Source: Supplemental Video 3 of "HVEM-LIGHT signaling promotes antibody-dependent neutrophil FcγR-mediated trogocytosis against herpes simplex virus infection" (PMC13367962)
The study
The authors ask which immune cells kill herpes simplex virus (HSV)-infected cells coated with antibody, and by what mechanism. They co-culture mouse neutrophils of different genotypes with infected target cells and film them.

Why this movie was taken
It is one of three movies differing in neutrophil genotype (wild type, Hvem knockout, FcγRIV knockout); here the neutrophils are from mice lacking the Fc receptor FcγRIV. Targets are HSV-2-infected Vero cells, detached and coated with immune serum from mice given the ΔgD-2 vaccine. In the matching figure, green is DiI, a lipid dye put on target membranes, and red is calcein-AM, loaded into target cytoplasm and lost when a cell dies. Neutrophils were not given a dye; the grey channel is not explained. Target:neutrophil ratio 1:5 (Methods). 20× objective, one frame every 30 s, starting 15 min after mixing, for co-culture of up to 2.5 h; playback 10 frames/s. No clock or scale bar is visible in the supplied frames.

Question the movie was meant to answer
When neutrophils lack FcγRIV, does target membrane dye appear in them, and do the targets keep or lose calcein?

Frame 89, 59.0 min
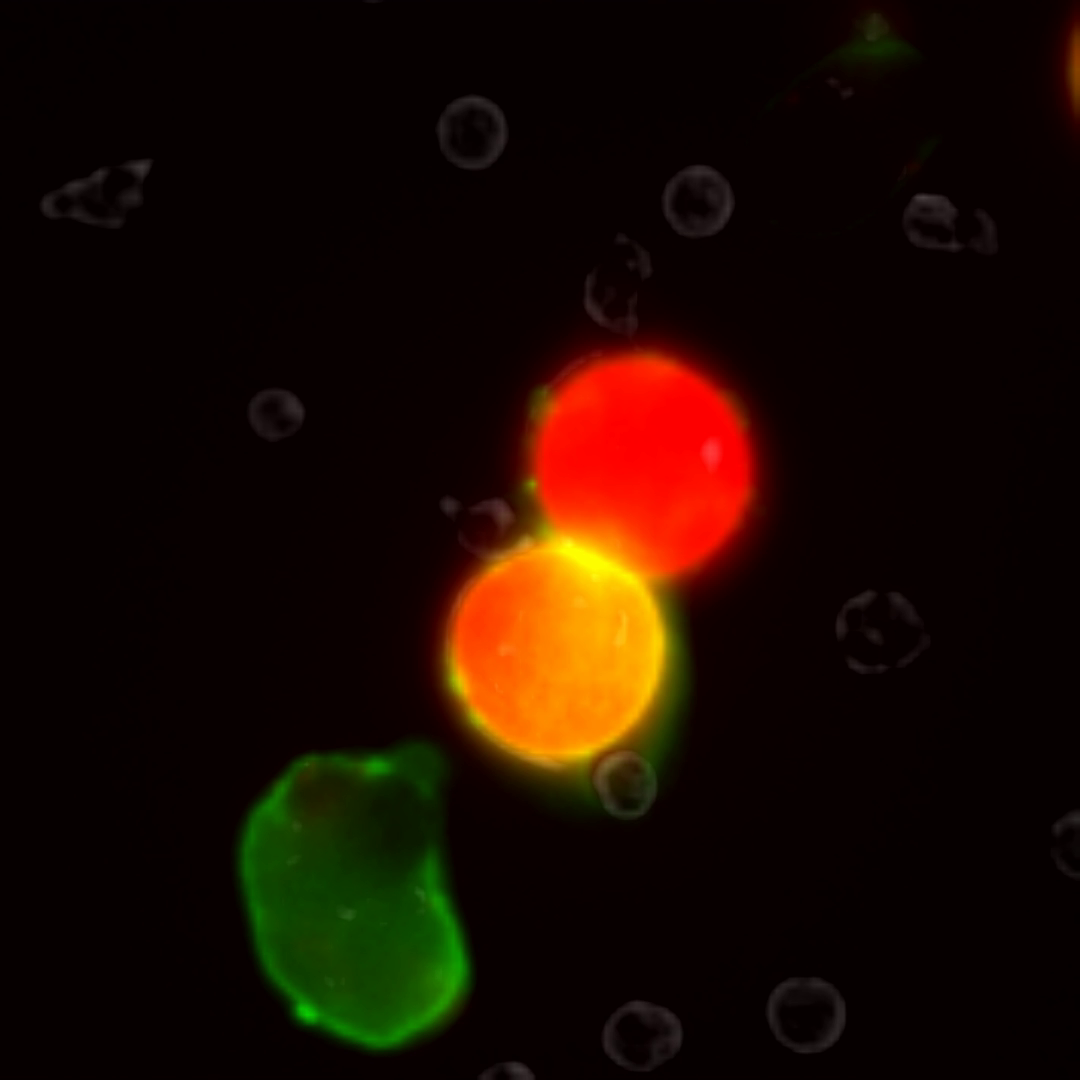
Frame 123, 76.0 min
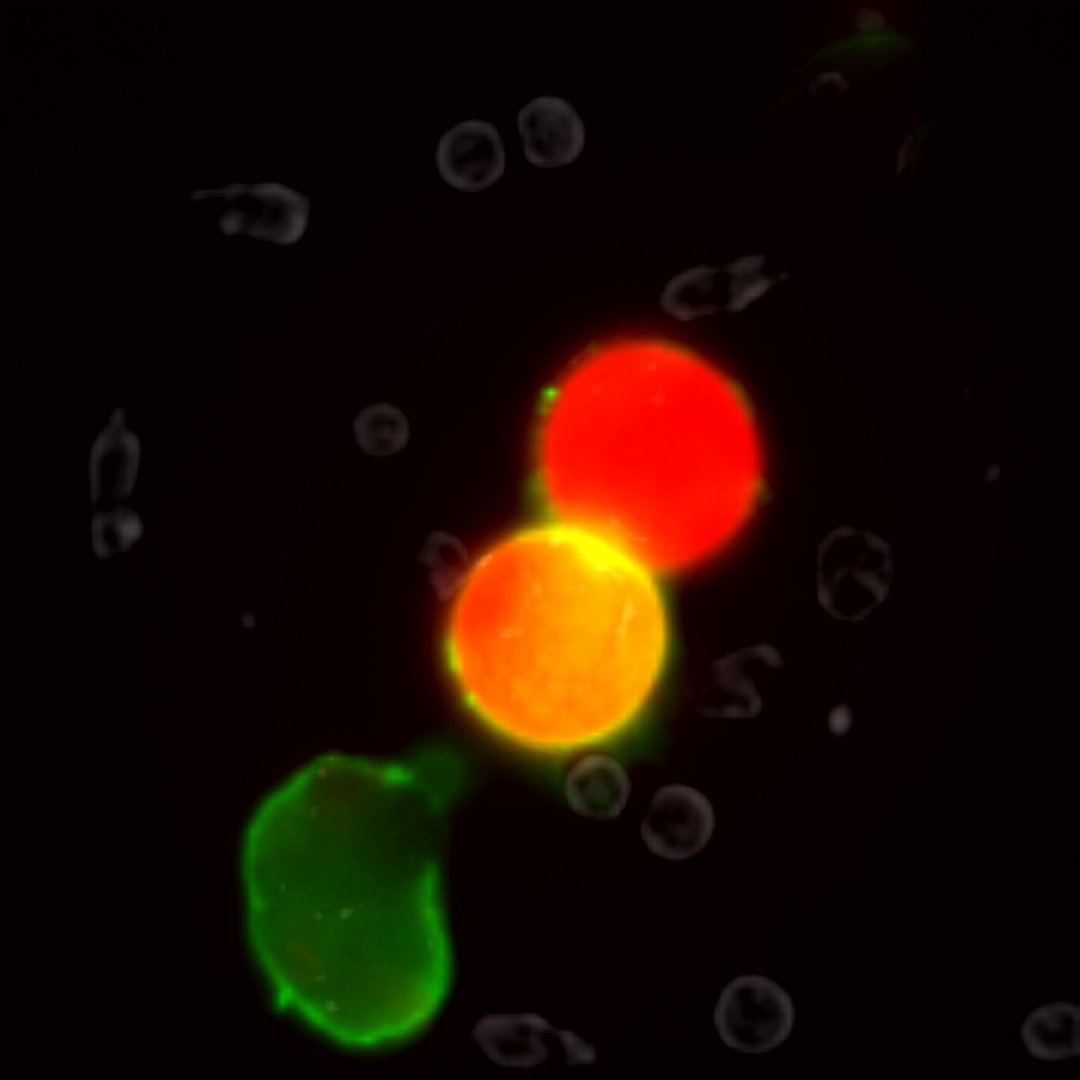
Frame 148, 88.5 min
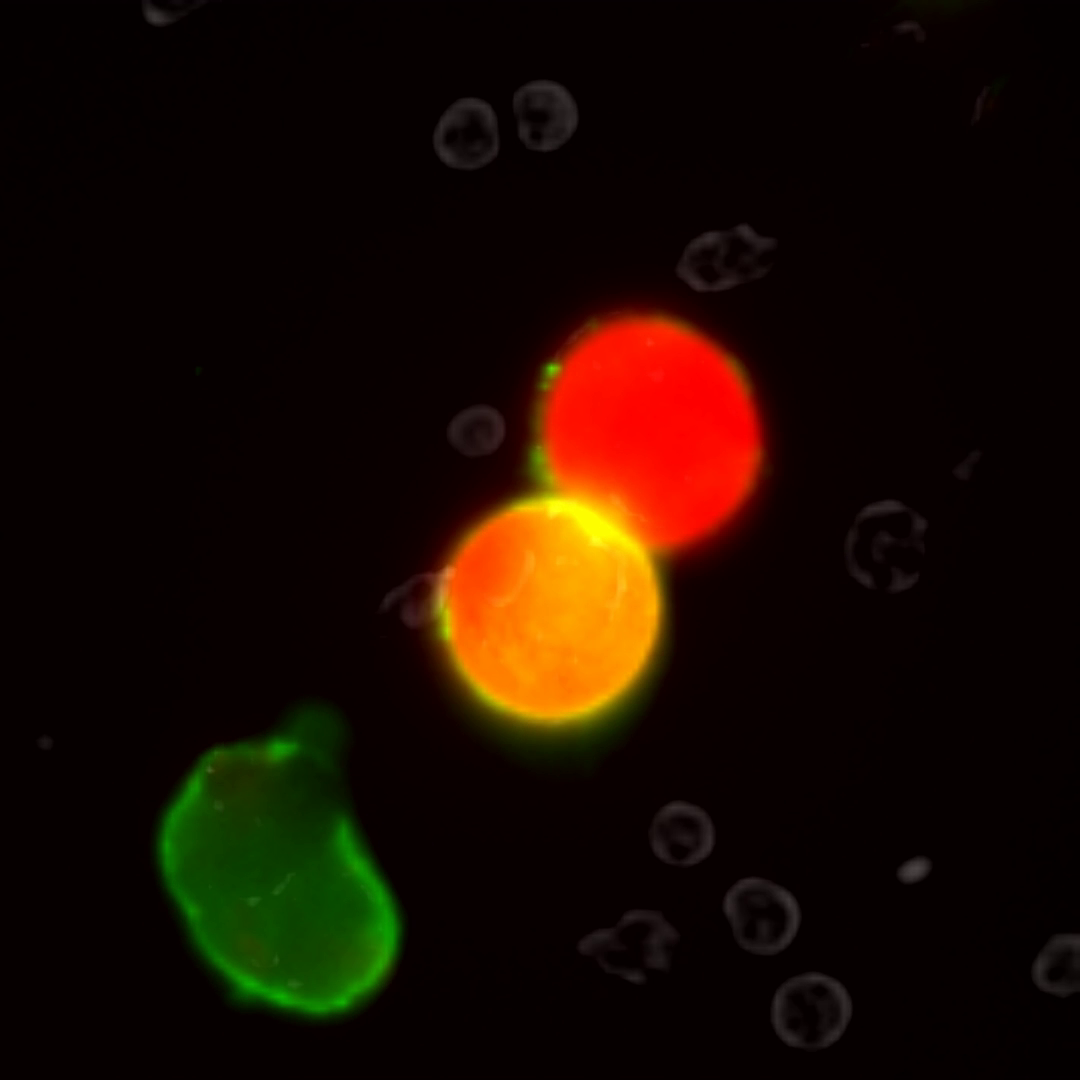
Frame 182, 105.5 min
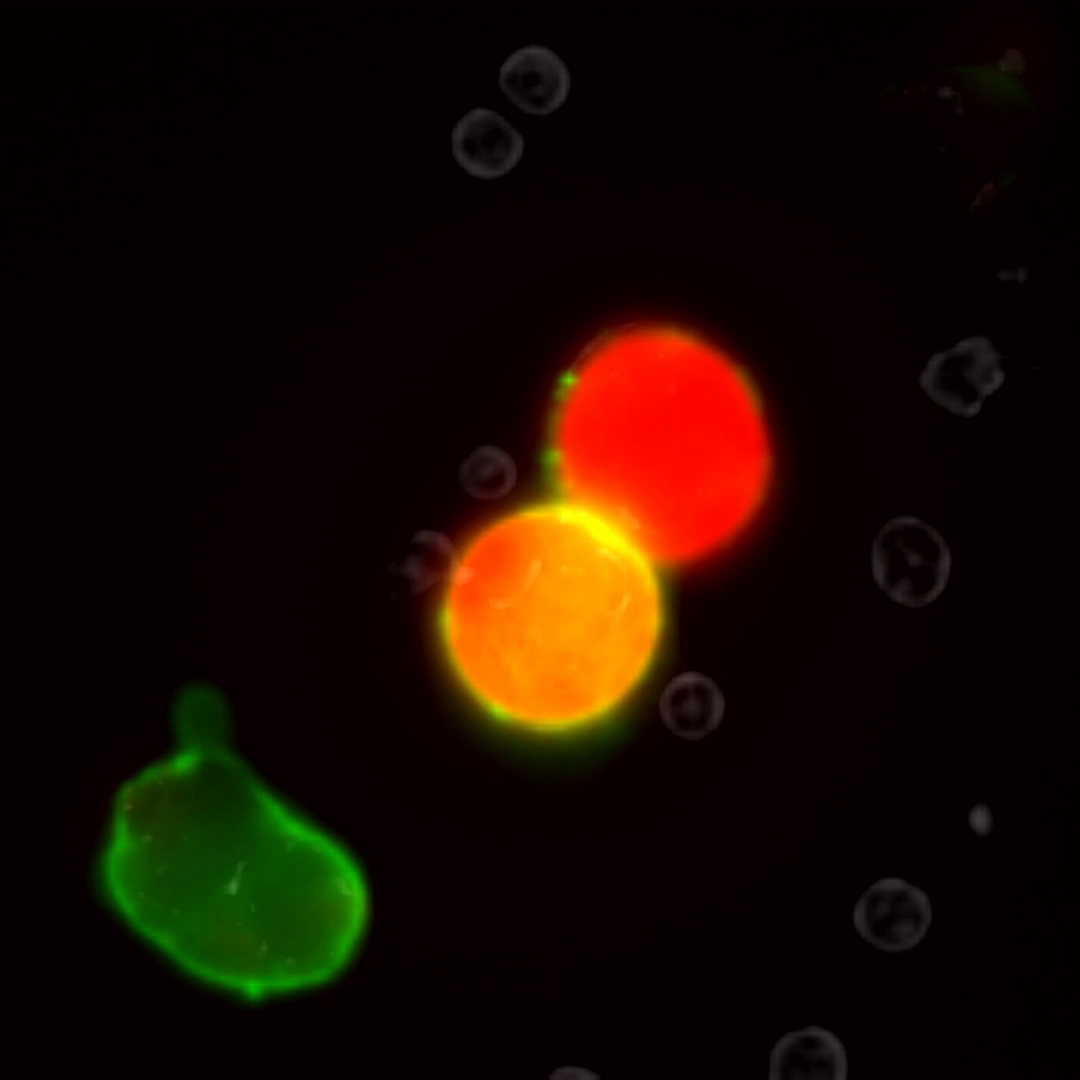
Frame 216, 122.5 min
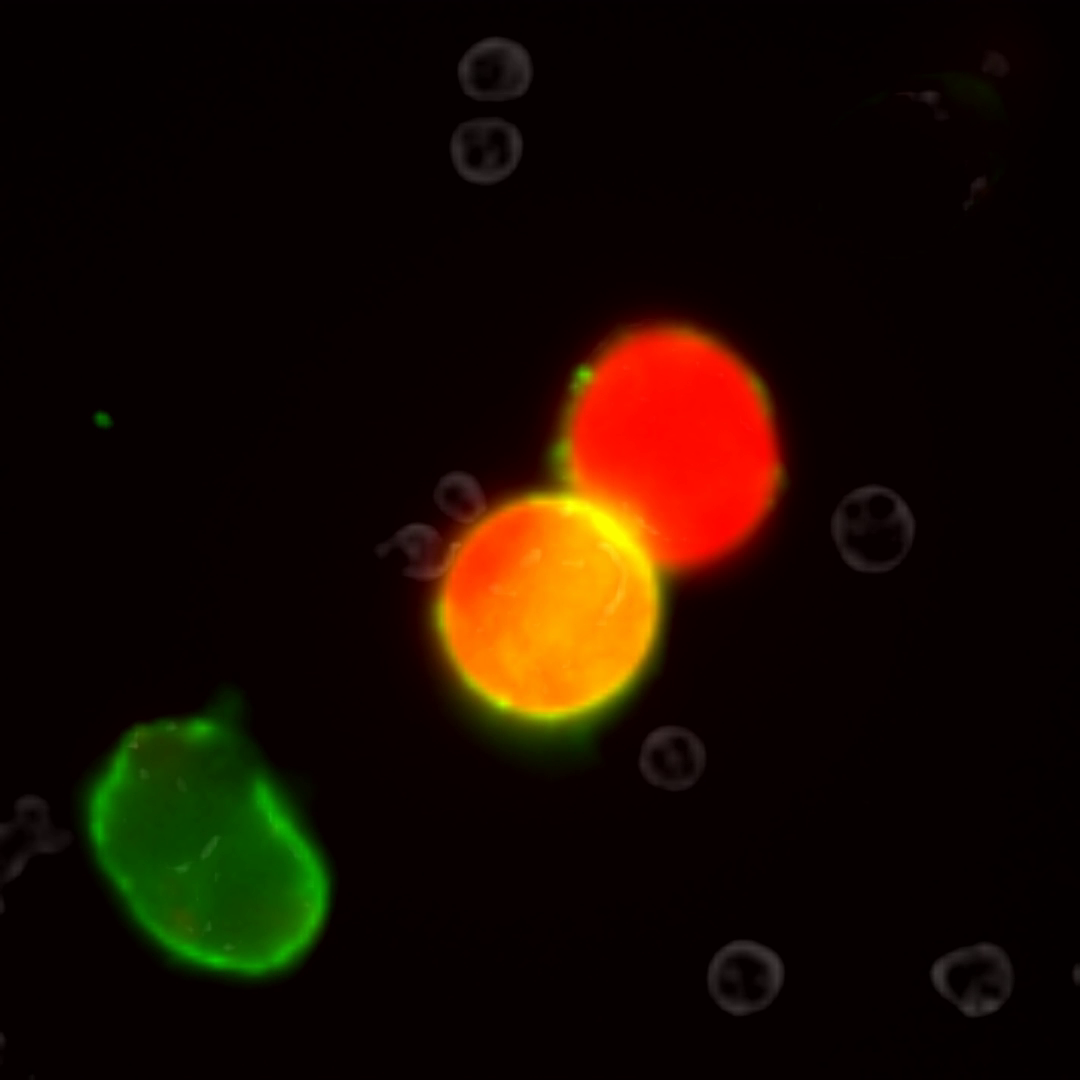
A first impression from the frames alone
One FcγRIV-deficient neutrophil works on one target for about 90 min without visible killing or DiI uptake. Frames: the cell enters the cleft by 59 min, moves to the shoulder, and keeps stretching, rounding, backing off and returning until 149.5 min. The target keeps calcein throughout. Knowledge: neutrophils can adhere through CD11b/CD18 and bind IgG through other Fcγ receptors. Inference: holding on to an opsonised target may be separable from the step that damages it, with FcγRIV needed mainly for the second. Saturated calcein could hide slow partial leakage, and projection cannot prove membrane contact.

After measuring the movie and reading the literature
Neutrophil clings to its target without killing
One neutrophil lacking the antibody receptor FcγRIV stayed at the edge of one antibody-treated target cell for about 88 minutes, still moving, without visibly taking its dyed membrane or killing it, but neutrophils of another genotype also touched a surviving target for a long time, so the missing receptor need not be the reason.

Neutrophils kill antibody-coated cells by biting membrane from them, which requires holding on and then doing damage. The first reader proposed that one FcγRIV-deficient neutrophil did the first without the second. The decisive tests, non-immune serum, a marker of infection on the target, receptor blockade and many pairs, are not available, and one comparison that is available speaks against a role specific to FcγRIV.

The observation holds for one neutrophil on one target. It is followed without interruption, and from frame 89 its edge lay within 3 px of the target outline in 166 of 182 frames. It kept its 30-s step length but its net 15-min travel fell from 163 to 30 px. Two other cells touched in only 21 of 270 and 8 of 256 frames. A cell hovering near the second target also travelled little, without ever touching, so confinement alone proves nothing, and without z-stacks membrane contact is inferred.

The neutrophil gained no green beyond the target's halo, where wild-type uptake is strong; clipping of the green display would hide weak uptake. Calcein is saturated inside the target and its halo drifts down slowly without a step, unlike the abrupt deaths in the companion movies.

The cause remains open. A wild-type neutrophil reached a target that died about 2.5 min later, which fits the reader's idea, but that is one event, and wild-type neutrophils then remained on the dead target for over 100 min. In the Hvem-/- movie, whose neutrophils lack HVEM rather than FcγRIV, grey cells touched a surviving target in 115 of 120 frames, with a motile cell at its outer side by eye, while the neighbouring target died. Targets differ, then, in whether contact kills them. Infection at multiplicity 0.1 means some may be uninfected, and this explains survival as well as receptor loss does.

The paper reports no calcein loss and lower DiI intensity, yet nearly normal frequencies of DiI-positive FcγRIV-deficient neutrophils. Enlarged, its 120-min still shows a neutrophil at this very site, unmarked. Its duration is not measured. Elsewhere, FcγRIV blockade left neutrophils at coated skin but prevented damage, and integrin-regulated conjugates are an established early step.

I conclude that a long, non-lethal contact is real in projection, of a known kind, and that this movie cannot say whether FcγRIV is why it was non-lethal.

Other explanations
1. The target is uninfected, poorly coated or otherwise resistant, whatever the neutrophil. For: infection at MOI 0.1 overnight; in the Hvem-/- movie one live target dies and its touching neighbour, also contacted, survives. Against: something holds the neutrophil, though integrins could do so without IgG. No marker, so untested. Probability 0.35.
2. Trapping or confinement beside a large round object, without specific adhesion. For: the hovering cell's small net travel; no z-stack. Against: that cell never touched (0 of 102 frames); the focal cell's processes overlie the target. Probability 0.2.
3. Slow partial killing or weak DiI uptake hidden by display. For: saturated calcein, clipped green, halo drifting down. Against: no step, stable radius, no DiI excess over halo. Probability 0.1.

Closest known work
Nearest: PMC13367962 (opened, source): same movie and targets; reports no killing, lower DiI intensity and nearly unchanged bulk DiI+ frequency without FcγRIV. New here: only the duration of one contact.
PMC9606225 (opened in part): FcγRIV-blocking antibody in mouse skin blistering left neutrophils at the immune-complex-coated junction in comparable number but prevented activation and damage; the authors suggest FcγRI and FcγRIII may compensate. Same separation of presence from damage; differs in tissue, blocking antibody, no single-target contact.
PMC10742634 (opened in passages): human neutrophils with opsonised tumour cells; CD11b/CD18-regulated conjugates and trogocytosis accompany killing. Same adhesion step; there conjugates tracked killing.
PMC6363688 (opened in passages): human FcγRIIIb as a decoy restraining trogocytosis and killing, FcγRIIa triggering. IgG binding and killing differ by receptor; no dwell imaging in the passages read.
PMC9252436, PMC5815619: search abstracts only.

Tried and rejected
Track swap with the rounded neighbour: rejected; one unbroken track, both cells visible side by side. Passive drift: rejected as sole cause; rounded neighbours touched in only 8 of 256 and 21 of 270 frames. Repeated frames: none found, minimum frame difference 0.83; large changes at 75-78 are the pair swinging. Late DiI gain: explained by target halo. The neutrophil stripping a DiI-poor patch: rejected; the DiI minimum at 85-105 degrees was there at frame 1 and grew shallower, 60 to 76 grey levels. Falling total red area: largely the other target shrinking, radius 113 to 104 px. Single-cell tracking in the Hvem-/- movie: only any-cell contact could be counted.

